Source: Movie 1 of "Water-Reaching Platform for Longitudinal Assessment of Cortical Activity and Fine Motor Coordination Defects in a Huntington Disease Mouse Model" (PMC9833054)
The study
The authors train water-restricted, head-fixed female mice, zQ175 Huntington disease model and wild-type littermates, to reach for a water drop on a spout. They film the forelimbs and image the cortex over about two months, starting at about 5.5 months of age.

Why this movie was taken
It is an example trial from a wild-type mouse; the testing day is not given. Top panel: widefield GCaMP6s (Thy-1) signal of the dorsal cortex through a transcranial window, as ΔF/F in false colour (no colour bar), corrected with green reflectance; scale bar 0.5 mm. Middle: front view; bottom: side view, under infrared light, with water spout and paw-resting platform. The paper tracks the left paw and calls the right hemisphere contralateral; hemispheres are not labelled here. In the protocol a light flash comes 2 s after recording starts, and a buzzer with a water drop (rewarded trials) at 6 s. No clock is printed; whether the file covers a full trial or plays in real time is unsure.

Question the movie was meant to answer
What do the forepaws do during a trial, and where and when does cortical signal change alongside?

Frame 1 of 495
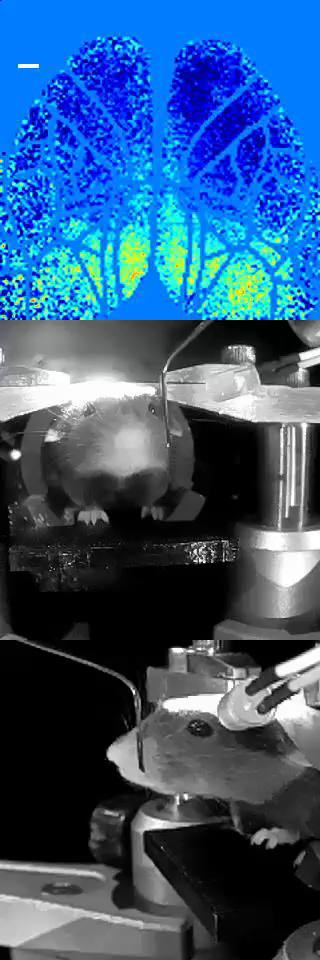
The mouse is waiting with both forepaws on the resting platform, neither one lifted toward the spout hanging beside its snout. To obtain water it must lift and aim a forepaw, collect the drop and bring it to the mouth. From other work, motor cortex pyramidal neurons help drive such a reach through the brainstem and spinal cord, while somatosensory cortex receives touch and limb-position signals, and each hemisphere mainly serves the opposite limb. Thy1-driven GCaMP6s reports calcium entering excitatory neurons as they fire, pooled across many cell bodies and their processes. It rises and decays over hundreds of milliseconds, so it trails spiking. The trial asks which areas change around the light, the buzzer and water, and the reach.

At this moment cortical activity is split front to back. Signal is higher in posterior medial cortex, probably retrosplenial, and in posterior lateral territory, probably visual, and lower over frontal, motor and lateral sensory regions, on both sides. With the paws still, this pattern probably reflects spontaneous, internally coordinated activity, since midline and posterior areas often fluctuate together across the hemispheres at rest. One frame cannot exclude a response to an unseen stimulus, and low ΔF/F means below the chosen baseline, not silent neurons.

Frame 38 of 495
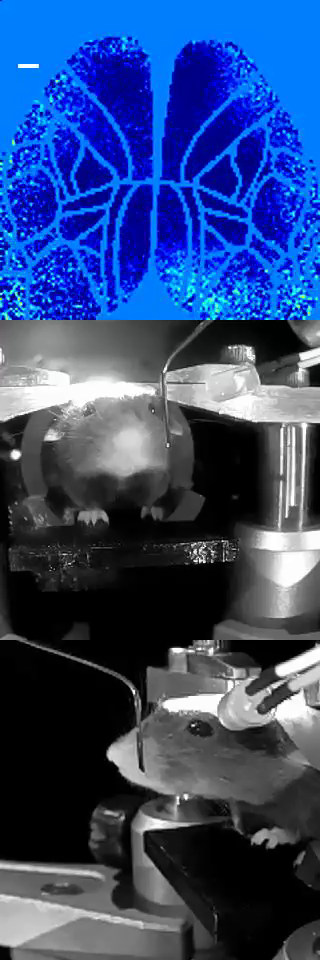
The posterior cortex finishes a burst of activity while the mouse keeps waiting, both forepaws still on the platform. Signal in the retrosplenial and visual territories first climbs on both sides, then fades until nearly the whole dorsal cortex is low. Visual signal peaks early and weakens while the two retrosplenial areas stay high together; the last activity lingers at the back of one hemisphere, the one with the lower frontal signal at the start.

This rise and fall without a reach supports the earlier reading of spontaneous, coordinated activity, probably sustained by links between retrosplenial and visual areas and across the midline. The fall probably reflects reduced firing, with calcium clearance and GCaMP6s decay smoothing its time course. A shift in arousal, an unseen stimulus or leftover blood-flow signal could also contribute. The motor cortex shows no clear build-up toward a reach, although weak or sparse preparatory firing could escape this pooled signal.

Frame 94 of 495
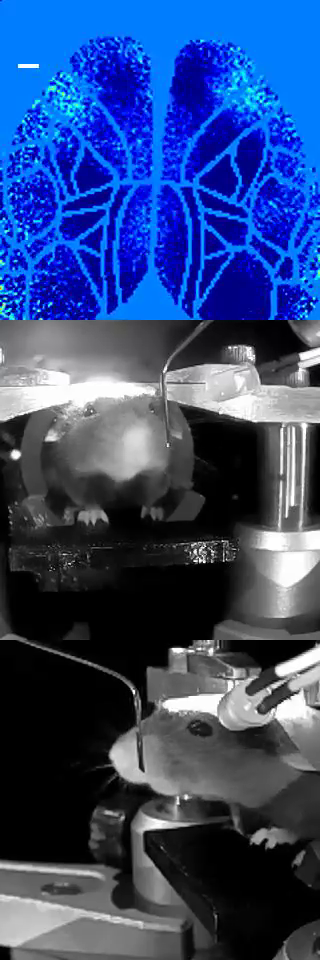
Activity shifts from the back of the cortex to the front, while the mouse still keeps both forepaws on the platform. The remaining visual and retrosplenial signal fades first; then both anterolateral frontal areas, faintly active before, brighten slowly and together from about frame 55. The side without the last posterior activity peaks near frame 64 and eases, while the side that held it keeps climbing until about frame 85. The location suggests anterolateral motor cortex, whose preparatory activity guides planned licking in other mice (PMC10620095).

By frames 91–94 the whiskers fan forward around the snout, and signal rises modestly in retrosplenial cortex and in lateral sensory territory, probably the whisker barrel field. This suggests the mouse is becoming more alert and moving its face, with whisker feedback reaching sensory cortex, although the anterolateral rise began well before the whiskers spread. Anticipation of water, an unseen cue or another spontaneous fluctuation could explain the frontal rise. Without a paw lift, it cannot yet be called reach preparation.

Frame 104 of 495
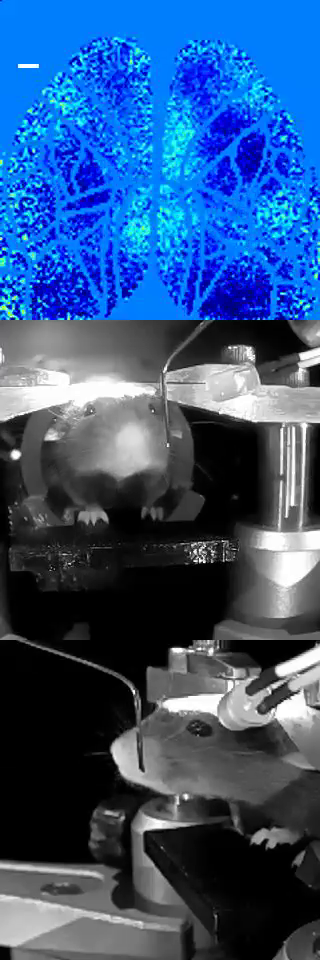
Activity spreads from the anterolateral frontal areas into a band along the midline while the mouse keeps waiting, both forepaws on the platform. Retrosplenial cortex is already slightly raised in one hemisphere; from about frames 94–95, just after the whiskers fanned, retrosplenial and medial frontal cortex climb on both sides. The frontal part, probably secondary motor and neighbouring cingulate cortex, is fully up by about frame 100, most clearly in the hemisphere whose retrosplenial area lagged. There, lateral sensory cortex, probably barrel field, also brightens as the anterolateral focus weakens.

The whiskers swing out of their forward fan and keep changing position, so the face is active while the limbs are not. In other mouse studies medial frontal and retrosplenial areas are strongly interconnected, and their activity often accompanies arousal and whisking, which probably explains the band. Visual cortex stays low, giving little support for a light-evoked response. The last brightening, at frame 104, is a cortex-wide crest of a flicker that recurs about every five frames, probably the blood pulse, so the band itself is not strengthening then.

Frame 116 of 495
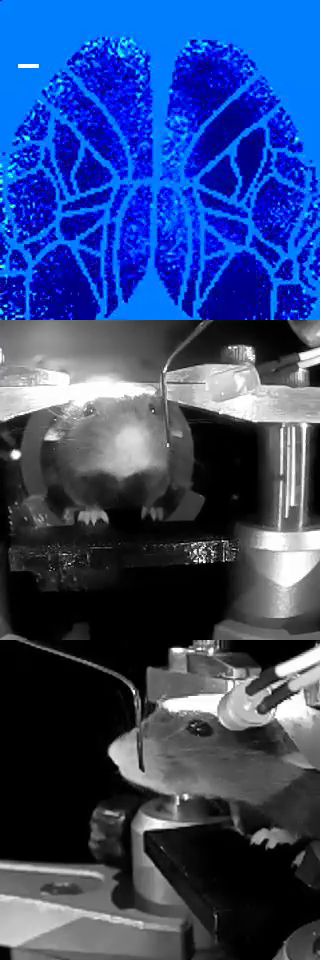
The midline network stays active while the mouse waits, both forepaws still on the platform. Medial frontal and retrosplenial cortex remain above their surroundings, with the frontal part stronger in the hemisphere that already led it. Beneath a fast flicker, posterior retrosplenial cortex slowly gains signal on both sides while the anterolateral frontal foci fade, so the activity is moving backward along the midline. The lateral sensory signal, probably barrel field, passes its peak. The whiskers no longer project ahead of the snout, so facial movement may still accompany the midline activity, but no reach has begun.

The repeated rises and falls, including the cortex-wide drop in the last two frames, are too quick and too widely shared to be neurons starting and stopping. They come about every five frames in all areas at once, and are probably the arterial pulse passing the reflectance correction incompletely. The evidence for firing is the lasting regional contrast and the slow posterior climb. A light-cue effect cannot be established, since no flash is visible.

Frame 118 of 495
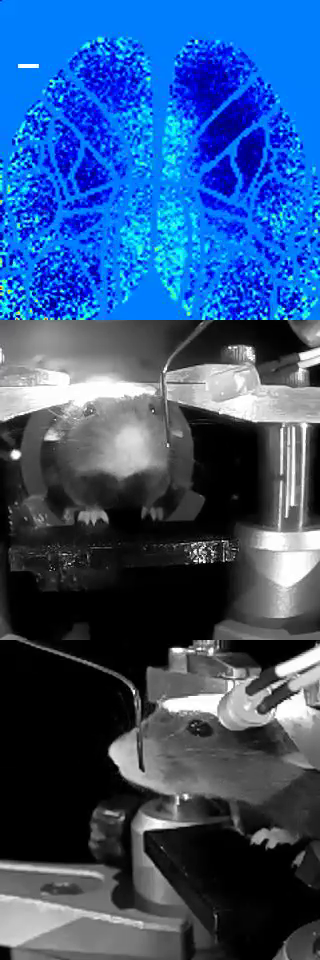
The midline network simply holds its activity while the mouse keeps waiting, both forepaws on the platform. The whole cortex brightens again within two frames, undoing the drop just before it; this is the upswing of the recurring cortex-wide flicker, probably the blood pulse, not a new burst of firing. Such a reversal is also faster than GCaMP6s decay would allow for a network switching off and on.

Underneath, the regional pattern is steady: retrosplenial and medial frontal cortex stand above their neighbours on both sides, while lateral motor and limb sensory cortex stay low, especially in the hemisphere with the stronger medial frontal signal. Posterior retrosplenial cortex, and visual cortex weakly in the same hemisphere, continue their slow climb. This fits sustained coordinated firing in linked midline circuits, probably tied to arousal or waiting rather than to moving a paw. Visual cortex follows rather than leads, which gives little support for a light-evoked response but cannot rule out an unseen flash.

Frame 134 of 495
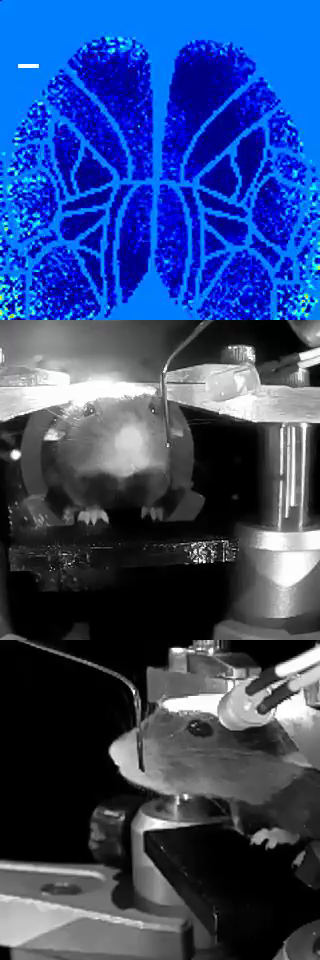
The midline network disengages while the mouse keeps waiting, both forepaws on the platform. Medial frontal cortex fades gradually and almost equally on both sides. The asymmetry lies behind it: posterior retrosplenial cortex sinks early in the hemisphere with the weaker band, nearing the display floor by about frame 130, while its partner declines more slowly and visual cortex beside it lingers. By the end most of the dorsal cortex is low, and posterior retrosplenial cortex, among the most active areas at the start, has become one of the lowest on the side that faded earlier.

This loss of regional contrast is better evidence for reduced firing than the earlier two-frame drop, because a pulse or illumination change should not reorder the areas. The linked circuits probably quieten as arousal or internal drive ebbs, with GCaMP6s decay prolonging the fade. Slow blood-flow signal could contribute, and remaining differences may be hidden near the bottom of the display range. Limb motor and sensory areas also stay low, so no reach-related rise is visible yet.

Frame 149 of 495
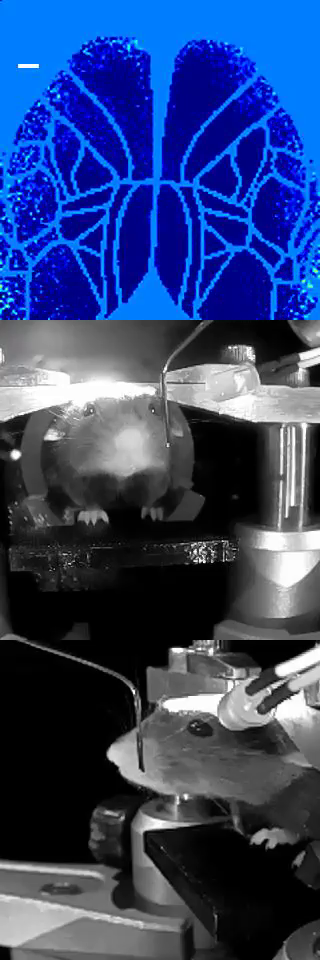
The cortex sinks into a broader low state while the mouse keeps waiting, both forepaws on the platform. After a brief, slight rebound, the retrosplenial area that had outlasted its partner loses its remaining signal, and visual cortex on the same side fades from a grainy, moderate level until both are near the display floor. Limb motor and sensory areas stay low throughout. Faint signal persists mainly in lateral sensory and some frontal cortex of the opposite hemisphere, while the speckle along the outer edges is probably noise.

The earlier loss of midline activity has therefore become part of a wider decline. Excitatory firing probably falls across linked areas during quiet waiting, with GCaMP6s decay stretching the fade. Incompletely corrected blood-flow changes could deepen such a shared decline, and values at the floor hide any further fall or small regional differences. No rise suggests a response to light or preparation to reach.

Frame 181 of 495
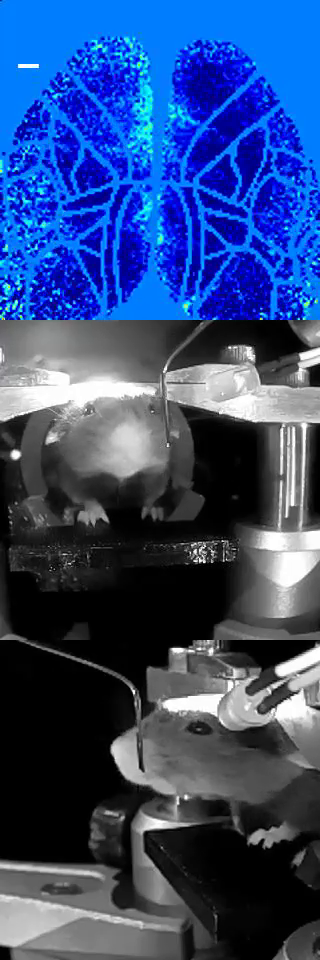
The cortex leaves its low state as the face starts to move, while the mouse keeps both forepaws on the platform. The snout and lower face begin changing posture by about frames 169–172; medial frontal and retrosplenial cortex lift from the display floor at about 174, and the frontal pole and lateral sensory territory, probably barrel field, start to climb with them. The rise is stronger in the hemisphere that kept faint lateral signal, not the one whose frontal band was stronger earlier. Limb motor and sensory areas rise much less.

Renewed arousal with sniffing or mouth movement probably drives this activity and sends sensory feedback to the lateral areas. The visible order, face then cortex, does not settle which commands which, since GCaMP6s lags firing. The bright midline strip in the last two frames should be read cautiously: it appears suddenly, hugs the large midline vein and adds to a crest of the cortex-wide pulse-like flicker, so blood or brain movement probably sharpens it. The slower rise and the left–right contrast better support changed firing. Anticipation of water remains possible.

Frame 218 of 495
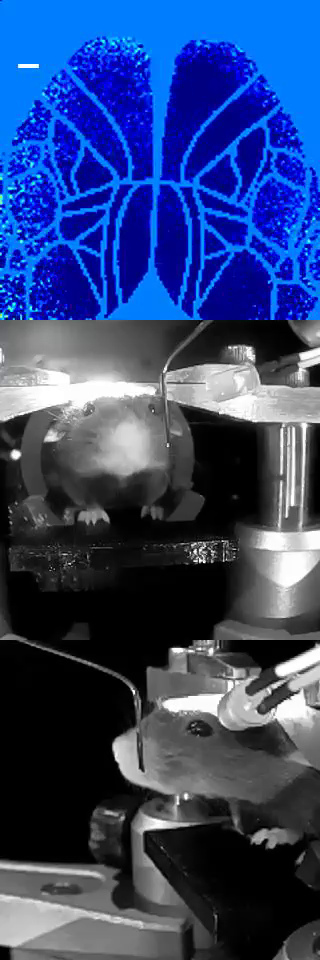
The cortical episode outlasts its midline flash, while the mouse keeps both forepaws on the platform. The bright strip beside the midline is gone by frame 184, only three or four frames after it appeared, too fast for GCaMP6s decay and probably vessel or brain movement. The slower signals tell more: retrosplenial cortex fades by about frame 192, medial frontal cortex declines more gradually, and the frontal pole stays raised until about 200. Lateral sensory territory, probably barrel field, keeps climbing to about 192 and holds that level until about 212, mainly in the hemisphere that led; the other side is weaker and waxes and wanes. Then both decline toward the low state.

This staggered fade suggests a short arousal or facial-movement episode, with whisker or face feedback outlasting the midline drive. A plateau lasting many frames is more than GCaMP6s decay would give, although edge noise and residual blood-flow signal could contribute, and whisker movement is slight. Limb motor cortex shows no sustained build-up, so the midline rise was not an immediate prelude to reaching.

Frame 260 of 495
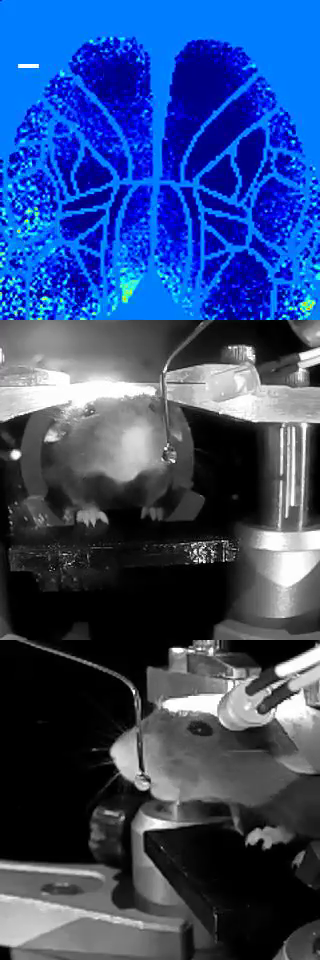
The trial reaches its reward: water first shows at the spout tip at frame 241 and hangs as a drop within two frames, yet the mouse still keeps both forepaws on the platform. Posterior retrosplenial cortex begins to brighten from about frame 228, before the water, mainly in the hemisphere that led the previous midline rise. It holds that level under a fast pulse-like flicker, then strengthens from about 258 as the whiskers fan forward and the snout changes posture, with weaker lifts in medial frontal and lateral sensory cortex.

The first rise may be spontaneous or anticipatory, and began too early for the buzzer if sound and water come together. The second probably reflects arousal and orienting once the mouse detects the water, with whisking adding sensory feedback. Limb motor cortex stays low, so no reach command is evident.

If recording starts at frame 1 and water comes at 6 s, playback is 40 frames per second and the light falls near frame 81. The anterolateral frontal rise began earlier, so light did not start it; the whisking and midline rise followed by about 0.25–0.35 s and could be cue-related.

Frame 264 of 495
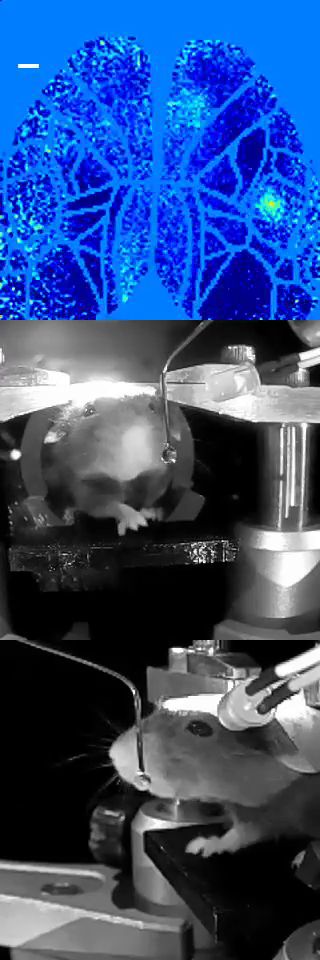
The mouse starts to move toward the water, whiskers first. The whiskers fan forward at frames 258–259; the forepaw farther from the spout lifts by 261, half a second after the water came, and swings inward, ending with open digits near the midline, low over the platform. The drop still hangs untouched, so this is an opening reach or a repositioning.

Medial frontal and retrosplenial cortex rise on both sides from about 260, apart from a small pulse-like dip. Against this, one hemisphere, not the one that led the midline, develops two foci. The lateral sensory focus, probably barrel field, appears at 262, about 0.1 s after the whiskers fan; medial frontal cortex, probably secondary motor, reaches the same level about two frames later. In other mice a whisker touch activates barrel cortex and then whisker motor areas (PMC8285666), so whiskers brushing the spout or drop may drive this pair, although contact cannot be seen and movement feedback is an alternative.

Limb areas stay low. GCaMP6s lag or subcortical drive could explain this, so the order does not show that movement preceded its cortical command.

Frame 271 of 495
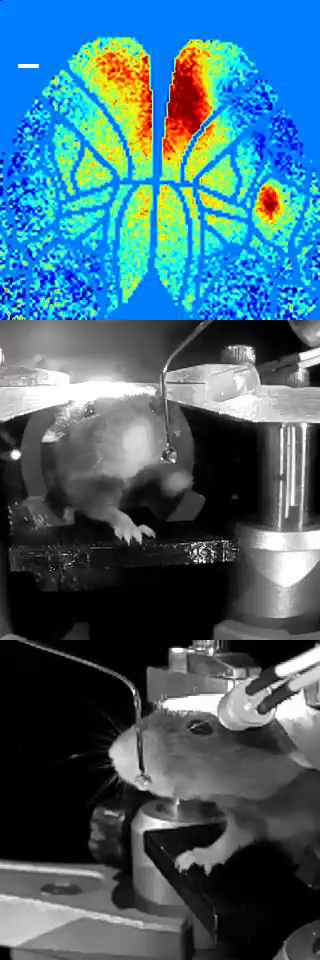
The mouse begins a reach-like movement with its other forepaw while a local sensory–frontal response grows into wider cortical activity. The first paw plants with spread digits, so its earlier lift now looks more like repositioning for support. The partner nearer the spout lifts by frames 270–271, blurred by speed, below the untouched drop.

Medial frontal cortex, probably secondary motor, and the small lateral sensory focus strengthen together in the same hemisphere well before this second lift. The opposite medial frontal cortex follows, probably recruited partly through the corpus callosum. Retrosplenial and limb sensorimotor areas rise moderately, most sharply by frame 269, while visual cortex lags.

This order fits secondary motor cortex helping prepare the reach, but support-paw movement, whisker touch and arousal could also drive it. The confined lateral focus still favours whisker input to barrel cortex. Some of the widespread rise may be movement or blood-flow signal, and unlabelled hemispheres prevent assigning the leading side to the lifted paw.

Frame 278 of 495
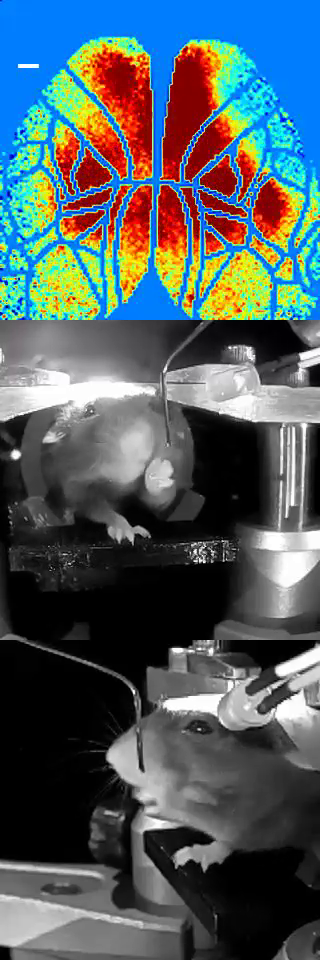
The mouse completes the reach, which confirms that the second paw's lift was goal-directed. The paw extends with open digits, meets the drop around frames 275–276, then draws down and inward with the digits closing. By frame 278 the drop has left the spout, and the paw is near the mouth with probable water on it; drinking is not yet clear. The support paw stays planted.

Limb and trunk somatosensory and neighbouring parietal cortex strengthen from frame 272, before contact and faster in the leading hemisphere; primary motor cortex joins. The other hemisphere catches up, retrosplenial cortex rises further, and visual cortex brightens last.

Contact cannot have started this rise. Motor commands, limb-position feedback and postural support probably did, with touch and reward adding to the later spread. Bilateral recruitment fits whole-body engagement, although movement or blood-flow signal may inflate it and display saturation hides the peaks. If the views are unmirrored, the left paw reaches and the leading hemisphere is probably contralateral.

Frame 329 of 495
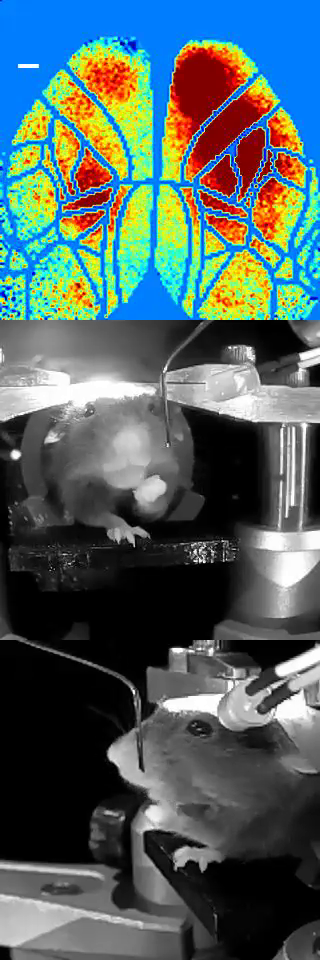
The mouse moves from reaching to drinking: the reaching paw stays closed beneath the mouth, its partner stays planted, and the jaw opens and closes onto the paw about every 6–7 frames, near 6 times a second at 40 frames per second. Mouse licking bouts run at 6–8 per second (PMC9075950), so the mouse is probably licking water from the paw, though the tongue itself is not resolved.

Cortical activity narrows. Medial frontal and retrosplenial signal fades first in the hemisphere opposite the leader, then along the leader's midline. The leader's frontal and primary motor cortex and forelimb sensory cortex stay saturated. Anterolateral motor and probable mouth territory climb on both sides through the licking, most in the leader, toward a peak near frame 326. Visual cortex stays high until about 316, then declines; the barrel focus weakens from about 312, consistent with less whisker input.

The mouth-area rise fits rhythmic jaw and tongue movement with oral feedback, and is too slow to be mere GCaMP6s decay. The imbalance strengthens the case that the leader is contralateral to the reaching paw. Saturation still hides peaks, and slow blood-flow signal may contribute.

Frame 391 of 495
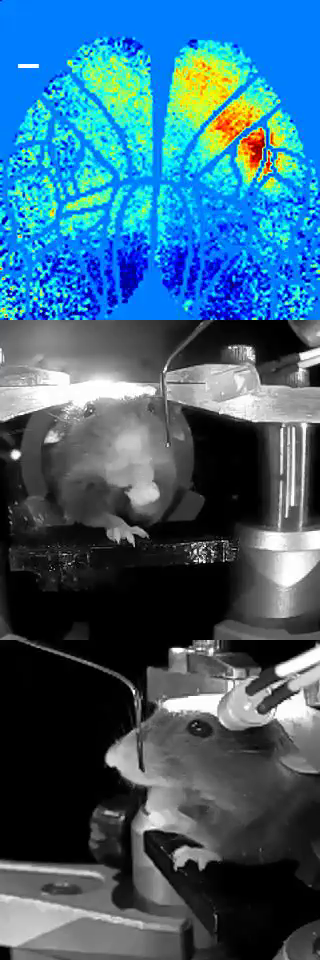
The mouse keeps licking the closed paw, its jaw still cycling at about 6 per second, while cortical activity contracts to the circuit serving the held limb. Posterior retrosplenial cortex falls to half its peak by about frame 345, visual cortex by 354 and the barrel focus by 356; hindlimb cortex takes until about 377, and mouth and anterolateral territories decline slowest, consistent with continued licking. In the leading hemisphere, secondary motor cortex weakens before primary motor cortex, leaving forelimb sensory cortex strongest at frame 391. This focus strengthens the case that the leader is contralateral to the raised paw.

Secondary motor drive probably wanes once the reach is done, while limb-position input, touch from the tongue and some motor output sustain the forelimb areas. The reach was nearly 3 s ago if playback is even, so GCaMP6s decay alone is unlikely to explain the focus, though it stretches the fade. The opposite trunk patch outlasts its neighbours but weakens by frame 391 although the support paw stays planted, so static support alone does not explain it. Delayed blood-flow signal may deepen the posterior drop.

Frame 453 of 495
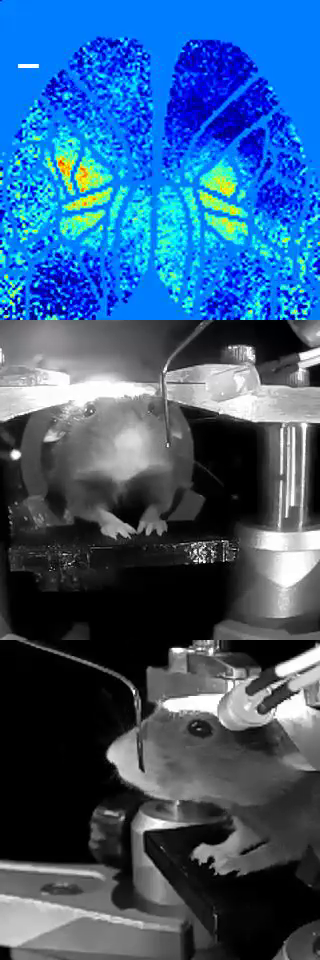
The mouse ends its holding phase and returns to two-paw support. The paw starts down from the mouth at about frames 393–395, comes down beside its partner by 406, lifts and opens again around 410–414, and settles by about 420. The jaw keeps cycling at about 5 per second after the paw has left, so mouth movement, probably swallowing or further licking, outlasts paw contact.

The leader's forelimb and motor focus begins to fade near frame 401 as the paw drops, then sinks near the display floor. This supports its link to raising and holding the paw, though GCaMP6s decay and blood-flow signal may shape the fall. Hindlimb and trunk sensory cortex turns upward on both sides at about 395–397, with the paw still airborne. It rises fast opposite the leader, nearly complete by 405, and slowly in the leader, peaking near 437; the opposite probable forelimb area joins from about 401. Then both sides fade.

Landing touch cannot start this rise; weight shifting, limb-position feedback and postural commands probably do, although the hindlimbs are hidden. The earlier trunk patch may therefore reflect postural adjustment.

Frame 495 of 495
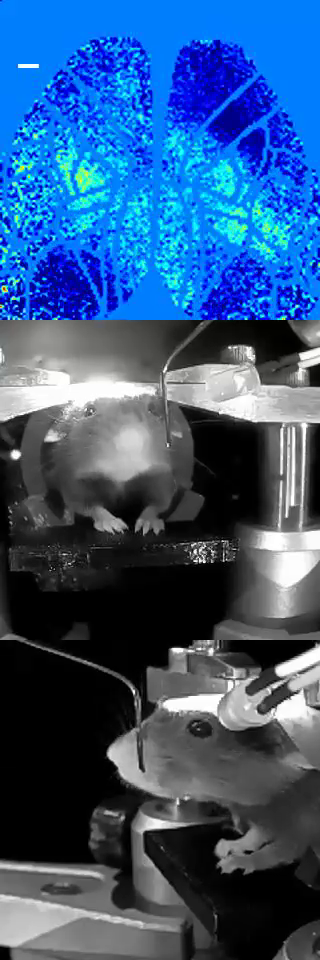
The mouse settles back into two-paw support with its jaw still moving at nearly 5 cycles per second. Around frames 462–468 the forepaws shift apart and back from the platform edge and the whiskers fan forward. During this movement a bright strip flashes along the midline on both sides, over retrosplenial and medial frontal cortex, more strongly opposite the leader. It lasts only frames 465–468, about 0.1 s, and follows the large midline vein; GCaMP6s could not rise and clear so quickly. Movement of the brain or of venous blood as the body shifts probably causes most of it, so it is weak evidence for renewed network firing.

Hindlimb and trunk sensory cortex behaves more like a neural response: it weakens, then recovers on both sides by about 481, joined in the leader by neighbouring parietal or posterior barrel cortex. Limb-position and whisker feedback after the shift probably drive this before it declines. Visual cortex stays low.

The leader's frontal and motor cortex, saturated during the reach, stays near the display floor, consistent with no new reach; delayed blood-flow signal could deepen that low.

